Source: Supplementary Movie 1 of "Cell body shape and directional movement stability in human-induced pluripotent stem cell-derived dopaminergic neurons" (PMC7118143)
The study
The authors film dopaminergic neurons made from human iPSCs as they migrate out of neurospheres on Matrigel-coated dishes, and measure cell body shape and movement in healthy control (HC) lines and lines carrying a RELN deletion.

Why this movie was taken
It illustrates the image-processing method on one tracked cell. The printed label reads HC1 (a healthy control line), sample no. 5, frames 1 to 50; the second number (201 to 250) appears to be a running image index, not time. Single panel: grey is phase contrast; the blue patch is presumably the region the software assigned to the cell body, not fluorescence. Nuclear GFP was used for tracking but is not evident here. The 244 x 244 pixel crop seems to be re-centred on the tracked cell, so background shifts may reflect its movement. Frames are 15 min apart; the analysed recordings run from about 42 to 54 h after plating. No scale bar.

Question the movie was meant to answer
Can the cell body of a single neuron be outlined automatically over time, and what do its shape and orientation do?

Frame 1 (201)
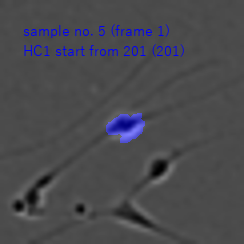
These are human dopaminergic neurons that have left a neurosphere and are dispersing as single cells on Matrigel. In migrating neurons generally, a leading process explores and grips the matrix. Microtubules and dynein then pull the nucleus into it while actomyosin squeezes from behind, so the soma tends to advance in steps, stretching and shortening as it goes. Reelin, the secreted protein encoded by RELN, acts through ApoER2/VLDLR and Dab1 to influence cytoskeleton, adhesion and orientation. This healthy-line cell therefore helps show how soma shape and heading normally behave, and whether they can be measured automatically.

The tracked neuron now looks bipolar: its compact, elongated soma lies along the line of its processes, one reaching toward a cluster of cell bodies, the other extending away on the opposite side. That alignment suggests tension along a shared axis, but a single frame cannot tell which process leads or whether the cell is moving. The assigned region includes some bright phase halo along one flank, so its notched edge is probably not true membrane shape. Nearby, one neuron has an oval soma with opposed processes and another is triangular with three, while long thin neurites cross the field, offering possible contacts or tracks. The small round bodies may be dying cells or fragments.

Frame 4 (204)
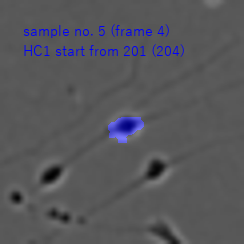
The tracked neuron is already migrating away from the cluster, led by the process on that side: measured from a small background speck, its soma gains about three quarters of its stretched core's length in 45 min, a little less at each step. It holds its bipolar form and axis. The dark core stays stretched while the soma moves fastest and shortens only at the end. That could reflect the rear catching up by actomyosin contraction, although softer focus at the end exaggerates it; the changing lower lobe of the assigned region is mostly halo.

One body in the cluster rounds into a separate spindle-shaped neuron. It then moves about twice as far as the tracked cell, closing in along the connecting neurite, which may serve as its track and could belong to either cell. The three-cornered neuron narrows to a spindle, broadens again and moves about a soma length away, trailing a thin process, so its forward pull probably exceeds its rear adhesion. A neurite above the tracked soma gains a sharp bend, suggesting altered tension or anchorage. The small bodies shift and pair up near thin processes, so some may be neurite swellings rather than dying cells.

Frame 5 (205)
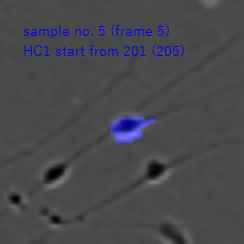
The tracked neuron slows further without stopping: measured from the background speck, its soma gains about a fifth of its dark core's length along the process facing away from the cluster. The core keeps its axis. The assigned region gains a thin spur along that process, but the process was already there. The spurt of outline could mean slight tapering of the soma into the process, as forward pull might give, or simply the region capturing more of the process base and halo.

The spindle-shaped neighbour closes in slightly again along the connecting neurite, supporting its use as a track. The neurite above loses its sharp bend and now meets a short side branch at a Y-shaped junction, so a new branch or crossing neurite is probably shifting the tension there. The paired small bodies slide away from the nearby teardrop-shaped neuron and now look strung along the curved end of its process, which favours neurite swellings over debris. The three-cornered neuron near the field edge moves farther from the tracked cell, and its broad end narrows.

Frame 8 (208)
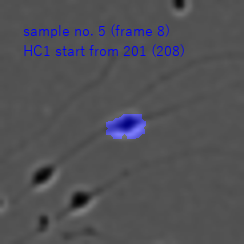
The tracked neuron speeds up along its leading process, away from the cluster. Measured against the background speck, its soma gains about one and a half core lengths in 45 min, in three nearly equal steps. The dark core is compact, stretches toward the leading process, then shortens, consistent with the nucleus being drawn forward and the rear catching up, although halo and a softer last frame distort the outline.

The spindle-shaped neighbour moves the same way but more slowly, so the gap widens. It may share the track, but is no longer closing in.

The teardrop-shaped neuron travels the opposite way, about two soma lengths, leaving a small swelling on its trailing process that stays nearly fixed to the dish, so that process is probably anchored or paying out. Opposite headings argue against one shared directional cue. The neurite above loses its side branch, while a longer one bows, probably losing tension. A small round body with a bright halo comes into view at the field edge.

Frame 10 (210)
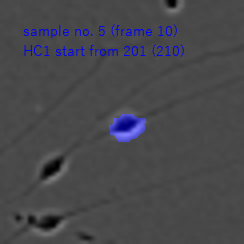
The tracked neuron keeps migrating away from the cluster, but almost stops: against the background speck and the round body, which stay fixed relative to each other, its soma gains only about a fifth of its length in 30 min. Its dark core stays modestly elongated while its tapered rear draws in, so this probably is a pause after the nuclear advance, with the rear closing up; halo adds to the rounder outline.

The spindle-shaped neighbour now covers about four times that distance, stretching along its axis and narrowing the gap, so my statement that it was no longer closing in held only briefly. The connection ahead of it now seems to split, one strand meeting the tracked cell's rear, the other heading toward the neurite that passes above. That second strand may be the neighbour's own leading process.

The teardrop-shaped neuron elongates and travels another soma length the opposite way, reaching the small bodies. Its trailing process straightens, as does the bent neurite above, suggesting both are now under greater tension.

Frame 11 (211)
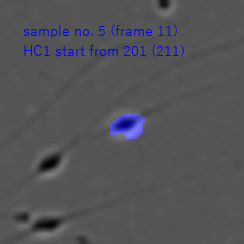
The tracked neuron speeds up again along its leading process with little change in body shape: against the background speck and the round body, the soma gains about 0.4 of its dark core's length in 15 min, roughly four times its rate over the previous half hour. The core keeps its axis, so nucleus and rear are probably moving together in a gliding phase. The new notch in its outline falls in the halo, and the softer focus here means it is not evidence of membrane retraction.

The spindle-shaped neighbour keeps pace, and its rear advances more than its front, shortening the soma. That fits rear contraction after the stretch seen earlier, though blur may exaggerate it. Its leading strand now appears to run into the neurite above, strengthening the idea that it follows that path and not the tracked cell's rear process.

The teardrop-shaped neuron stops, perhaps slipping back slightly, and separates from the small bodies, which draw together. Its reaching them did not establish a lasting attachment, and pull from its taut trailing process may now balance its forward traction.

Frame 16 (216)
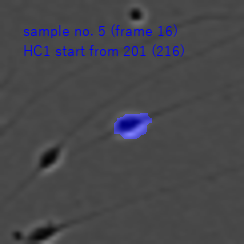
The tracked neuron keeps migrating along its leading process but slows: against the round body and the background speck, its soma gains nearly two dark-core lengths in 75 min, more than half of it in the first 30. The core is most compact near the end of the slow phase, then tapers toward the leading process again, possibly the start of another nuclear pull, although focus also sharpens then. Its rear process stays in place, so the trailing end pays out instead of detaching.

The spindle-shaped neighbour nearly matches that distance in its own uneven steps, so the gap widens and then recovers. Its soma turns to line up with the neurite above, now clearly separate from the tracked cell's rear process, supporting that path as its own.

The teardrop-shaped neuron reverses, moving most of a soma length back along its formerly trailing process, about half of it in the last 15 min. Stored tension there, or a polarity switch, could pull it back. A small body meets it and returns with it, so my earlier doubt about a lasting attachment weakens.

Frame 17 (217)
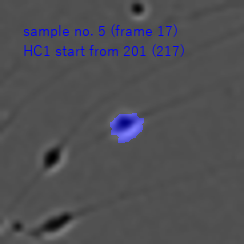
The tracked neuron breaks off its advance: against the background speck and the round body, its soma slips back by roughly a third of its dark-core length, with some sideways drift. The core shortens and loses its taper toward the leading process, so the nuclear pull I suggested did not follow through. Probably the front's grip or pulling force eased and tension in the rear process drew the soma back. Softer focus exaggerates the rounding, and the lower lobe of the outline is again halo.

The spindle-shaped neighbour also shortens and drops back slightly, while the neurite ahead of it bows in the same direction, so slackening along that path may contribute.

The teardrop-shaped neuron elongates and advances a third to half of a soma length along its formerly trailing process, now with a tapered tail. That favours active reversal over simple recoil. The small body stays on the dish as the gap widens, so it is not simply carried along as I suggested.

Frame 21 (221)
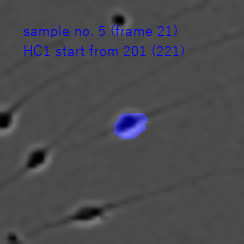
The tracked neuron recovers from its setback and resumes migration along the leading process. After another slight slip, its soma advances faster at each step, gaining about one and a third dark-core lengths net against the round body. Its core is shortest early, then lengthens and tapers forward as the largest advance begins, as expected when front traction again pulls the nucleus forward. So the slip was a brief loss of net traction, not a polarity reversal.

The spindle-shaped neighbour turns more compact and barely advances, widening the gap by nearly a core length, so the two somata are probably not mechanically coupled.

The teardrop-shaped neuron moves steadily more than one and a half soma lengths in the tracked cell's direction, confirming active reversal. The small body follows partway on its drawn-out tail, so some tethering looks likely after all.

Another neuron edges in behind, its process running parallel. With headings now agreeing, a shared guide such as aligned neurites becomes more plausible than I allowed.

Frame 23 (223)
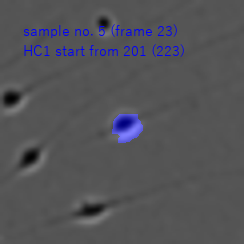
The tracked neuron continues along its leading process in an uneven step: against the round body, its soma gains about 0.4 of a dark-core length in the first 15 min, then only about a tenth. The core stays stretched and tapered forward during the faster part, then shortens and loses its taper as the cell slows. This fits nuclear pull followed by the rear catching up, although softer focus at the end exaggerates the rounding and the notch lies in halo. A small thickening on the rear process stays roughly in place behind the soma, so the trailing end is probably still paying out.

All the neighbouring neurons head the same way at different speeds, strengthening the case for a shared guide but independent motors. The neuron entering behind travels farthest, well over one soma length, while staying compact, so a rounded soma need not mean a pause. The teardrop-shaped neuron advances more than half a soma length, but the small body initially stays put before leaving view, weakening my tethering idea.

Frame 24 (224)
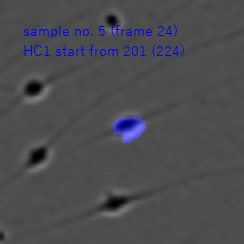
The tracked neuron slips back. Against the round body its soma loses roughly a third of its dark-core length, and the thickening on its rear process no longer stands apart, as expected if the soma has settled back against it. The core nonetheless lengthens a little along the line of its two processes. This could be stretch between opposing pulls or a new nuclear pull not yet moving the soma, although sharper focus accounts for some of the change. So elongation alone does not signal advance.

The spindle-shaped neighbour hardly moves on the dish, so the slip belongs to the tracked cell. Its front grip or pull has probably eased against tension in the rear process, as in the earlier setback. The two faster neurons keep going: the teardrop-shaped one gains over half a soma length, shortening to a diamond shape between taut processes as if its rear were catching up, and the one behind gains nearly a soma length while staying compact. A shared guide may set direction, but each cell apparently controls its own stepping.

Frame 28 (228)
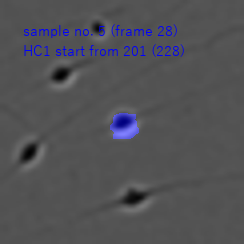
The tracked neuron regains the ground it had just lost: in the first 15 min its soma moves forward about a third of a dark-core length on the round body, returning to where it was before the slip. It then keeps roughly the spindle-shaped neighbour's slow pace. The recovery after a stretched phase would fit a nuclear pull that had not yet moved the soma, or simply a front regaining its grip; the small net gain does not decide between them. Its core shortens and rounds as the cell creeps on, as expected when pulling eases, although softer focus at the end exaggerates this and halo fills the lower outline.

The neuron behind shows the step cycle more clearly. It gains about two and a half soma lengths on the round body, elongating during a fast phase, rounding as it slows, then tapering forward again. So shape does track its stepping here, unlike its earlier compact run. The teardrop-shaped neuron catches up and draws about level with the tracked cell, stretches, then shortens with a slight slip, probably from rear tension.

A thin process now approaches the spindle-shaped neighbour at a steep angle to the shared axis, so the guides are not all parallel.

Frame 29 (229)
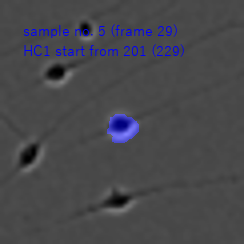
The tracked neuron keeps advancing along its leading process, gaining roughly half of a dark-core length on the round body. The background texture shifts by the same amount as that body, so this is true movement. The core becomes stubbier and less tilted along the axis of travel, so it moves while compact, probably as its rear catches up. Its rear process, with faint thickenings, is visible again behind it in sharper focus, fitting a trailing end still paying out.

The spindle-shaped neighbour advances slightly farther, bringing its soma closer to the steep process. That contact-like approach may therefore owe more to cell migration than to neurite growth.

The teardrop-shaped neuron instead slips back slightly. Its rear tapers into a thicker process and the point on its flank sharpens into a short spur, probably a new protrusion or a lingering adhesion. Rear tension remains plausible, and sharing a guide still does not synchronise these cells.

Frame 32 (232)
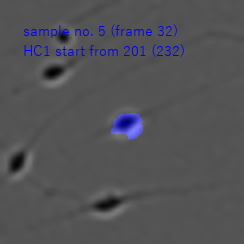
The tracked neuron makes its strongest run in several frames: after a slow start it gains just over one and a half dark-core lengths on the round body, nearly all of it in two equal, fast steps over the last 30 min. The bend in the neurite above shifts almost equally with that body, so the movement is real. Its core does not lengthen, but ends narrower and swings back into line with its processes, which could reflect front traction on the nucleus; the lower notch is halo.

The neuron behind shows that mechanism more clearly. It stretches into two lobes joined by a waist, then gathers into one oval at the front lobe's position, probably a swelling in the leading process or a squeezed nucleus followed by rear contraction. A swelling on its trailing process stays fixed to the dish.

The teardrop-shaped neuron advances mainly early, as its thick rear thins, supporting rear tension as the brake. The spindle-shaped neighbour lags. The steep process apparently continues beyond it toward the teardrop-shaped neuron, so neurite growth regains plausibility, though a change in focus could also reveal it.

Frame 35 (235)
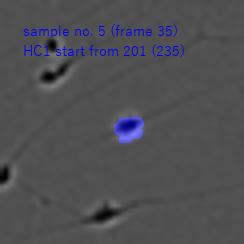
The tracked neuron brakes almost completely after its strong run, then makes a new step. Against the round body and the bright speck fixed beside it, it barely moves for 30 min and then gains about two thirds of a dark-core length in the last 15 min. Its core is briefly rounder just before that step, partly through soft focus, then ends elongated and tapered toward the leading process, consistent with renewed forward pull on the nucleus.

The neuron behind repeats its two-lobed stage: its round soma acquires a thickened process base, then a smaller front lobe beyond a waist. In migrating cortical interneurons, a swelling pushes out from the soma into the leading process and takes in the centrosome and other organelles before the cell body moves into it (PMC7642122). The gradual growth from the process base resembles that more than a squeezed nucleus, though no organelle is labelled here.

The spindle-shaped neighbour lags and probably slips, widening the gap. The teardrop-shaped neuron falls slightly behind the tracked cell; its flank spur persists, favouring a protrusion over a lingering adhesion. The neurite above again shows a branch at its bend, probably where another neurite pulls.

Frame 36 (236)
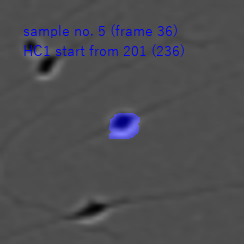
The tracked neuron follows its renewed forward pull with one of its largest single steps so far. Against the round body and a fixed speck on the dish, its soma gains more than 0.8 of a dark-core length along the leading process in 15 min. Its core becomes broader and loses some forward taper, as expected if the rear has closed up behind the advancing nucleus. The rear process remains visible, and the outline's lower corner is halo.

The neuron behind completes its two-lobed stage: its lobes merge into one oval about where the front lobe was, leaving only a thin trailing process. This strengthens the swelling-then-nucleus interpretation, probably with rear contraction emptying the back.

The teardrop-shaped neuron advances about a third of its length, falling slightly behind, while its flank spur shortens and blunts, so that protrusion is probably retracting. The spindle-shaped neighbour leaves view at the rear, fitting its lag, though its own motion cannot be followed.

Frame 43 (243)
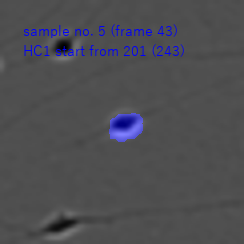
The tracked neuron makes little net progress for about 45 min after its strong step, then makes its longest sustained run. Against the round body it first gains not quite half a dark-core length, slips back about a third of one, and recovers part of it. It then advances more than two core lengths over the last hour. Its core broadens during the stall but is only slightly longer, mostly because focus sharpens, so the frames do not clearly show stretching before the run. It is compact, nearly as wide as it is long, during the run, then tapers again at the end. So this long advance happens in a rounded cell, with nucleus and rear probably gliding together.

The neuron behind moves through that stall, passing the round body and narrowing the gap, then lags slightly at the end as it rounds, so timing remains cell-specific. The teardrop-shaped neuron gains early, then stalls, perhaps slips a little, and re-elongates. Its leading process kinks and straightens again, suggesting that tension slackened and returned. Its flank spur is again visible, so my reading that it was retracting was premature.

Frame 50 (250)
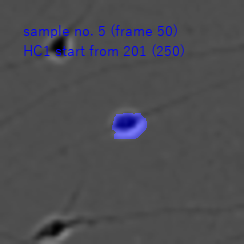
The tracked neuron keeps its course but slows almost to a stop in the first 45 min, then creeps on again. Measured from the thickening on its rear process, which stays fixed on the dish, the soma gains about one dark-core length in 90 min, most of it after the lull. Its core lengthens and tapers forward as movement resumes, then ends as a broader oval while the leading process persists. Traction has probably weakened without loss of polarity. The final frame shows the same picture as the one before it, so it cannot tell whether the cell then stops. The passing spur and notch in the outline fall in halo, so they do not show membrane remodelling.

The neuron behind swings sideways and returns, changing from round to three-cornered with a steep process, probably as competing pulls shift. The teardrop-shaped neuron lags slightly and elongates. Late on, a thin process appears at or near its flank spur. It could be a side branch growing from the spur, supporting a protrusion, but such sudden appearance could also mean a crossing neurite coming into focus.

Overall, heading stays more stable here than soma shape or speed.

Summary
Dopaminergic neurons migrate by gripping the matrix with a leading process, drawing the nucleus forward and then closing up the rear. In other migrating neurons, microtubules, dynein and actomyosin do this work; none is labelled here. Over about 12 h, the tracked neuron stayed bipolar and moved away from the initial cell cluster behind one persistent leading process, already advancing in the first interval. It covered about 15 dark-core lengths net, roughly 80% of the path it travelled. Its soma moved in uneven steps: fast at 1–1.75 h and again at 2.5–3 h, nearly halting between. It slipped back at 4 h, recovered by 5 h, slipped at 5.75 h and regained that ground by 6 h. It ran strongly at 7.25–7.75 h and stepped at 8.5–8.75 h. A third slip at 9.25 h interrupted it; it then ran until 10.5 h, slowed almost to a stop by 11.25 h and crept on. Each slip cost about a third of a core length. Its rear process apparently paid out behind it. Neighbours came to share its heading, but kept their own timing, and one reversed direction first.

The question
The movie answers this partly. The method assigns one connected region to the same neuron in all 50 frames, so automated tracking looks feasible, although the movie cannot show whether anyone corrected the outlines. The region also takes in phase halo along one flank and gains notches unrelated to the membrane (frames 1, 23, 32, 48). When it is nearly round its long axis is poorly defined: its orientation scatters by about 12 degrees (standard deviation), against about 6 for the dark core. Even the core appears shorter in brighter, softer frames, so shape readings carry a focus error. Heading is steadier than shape or speed: over successive stretches of about 2.5 h it stays within some 8 degrees, despite slips at frames 17, 24 and 38. Frame 50 repeats frame 49's image and adds no new time point. In related work from the same cell system, control neurons migrated straight outward while RELN-deletion neurons wandered (PMC6052151). This cell fits the control pattern, but one healthy cell says nothing about RELN deletion.

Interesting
First, the tracked soma's shape does not predict its steps. It sometimes tapers forward as it advances (frames 20–22), but its longest run occurs while rounded (frames 40–42), and across the movie core length and step size are not clearly related. Nuclear pull and rear closure may alternate faster than the 15-min interval, or nucleus and rear may glide together. Confidence is moderate, because focus alters apparent shape. Faster imaging with nuclear and membrane labels, plus dynein or myosin II inhibition, would test it.

Second, the neuron behind twice forms a two-lobed soma that merges at about the front lobe's position (frames 29–32 and 32–36). This resembles the cycle in cortical interneurons, where a swelling extends into the leading process and the cell body then moves into it (PMC7642122). Confidence is high for the sequence and low for its contents. Live centrosome, Golgi and nuclear markers would show whether organelles enter first.

Third, the teardrop-shaped neuron reverses (frames 11–21), after which nearby neurons share a heading but step independently. Rear tension, a polarity switch or aligned neurites could explain this. Confidence is high for the reversal, low for the cause. Laser-cutting the trailing process or guide neurites, and plating cells sparsely, would separate these explanations.

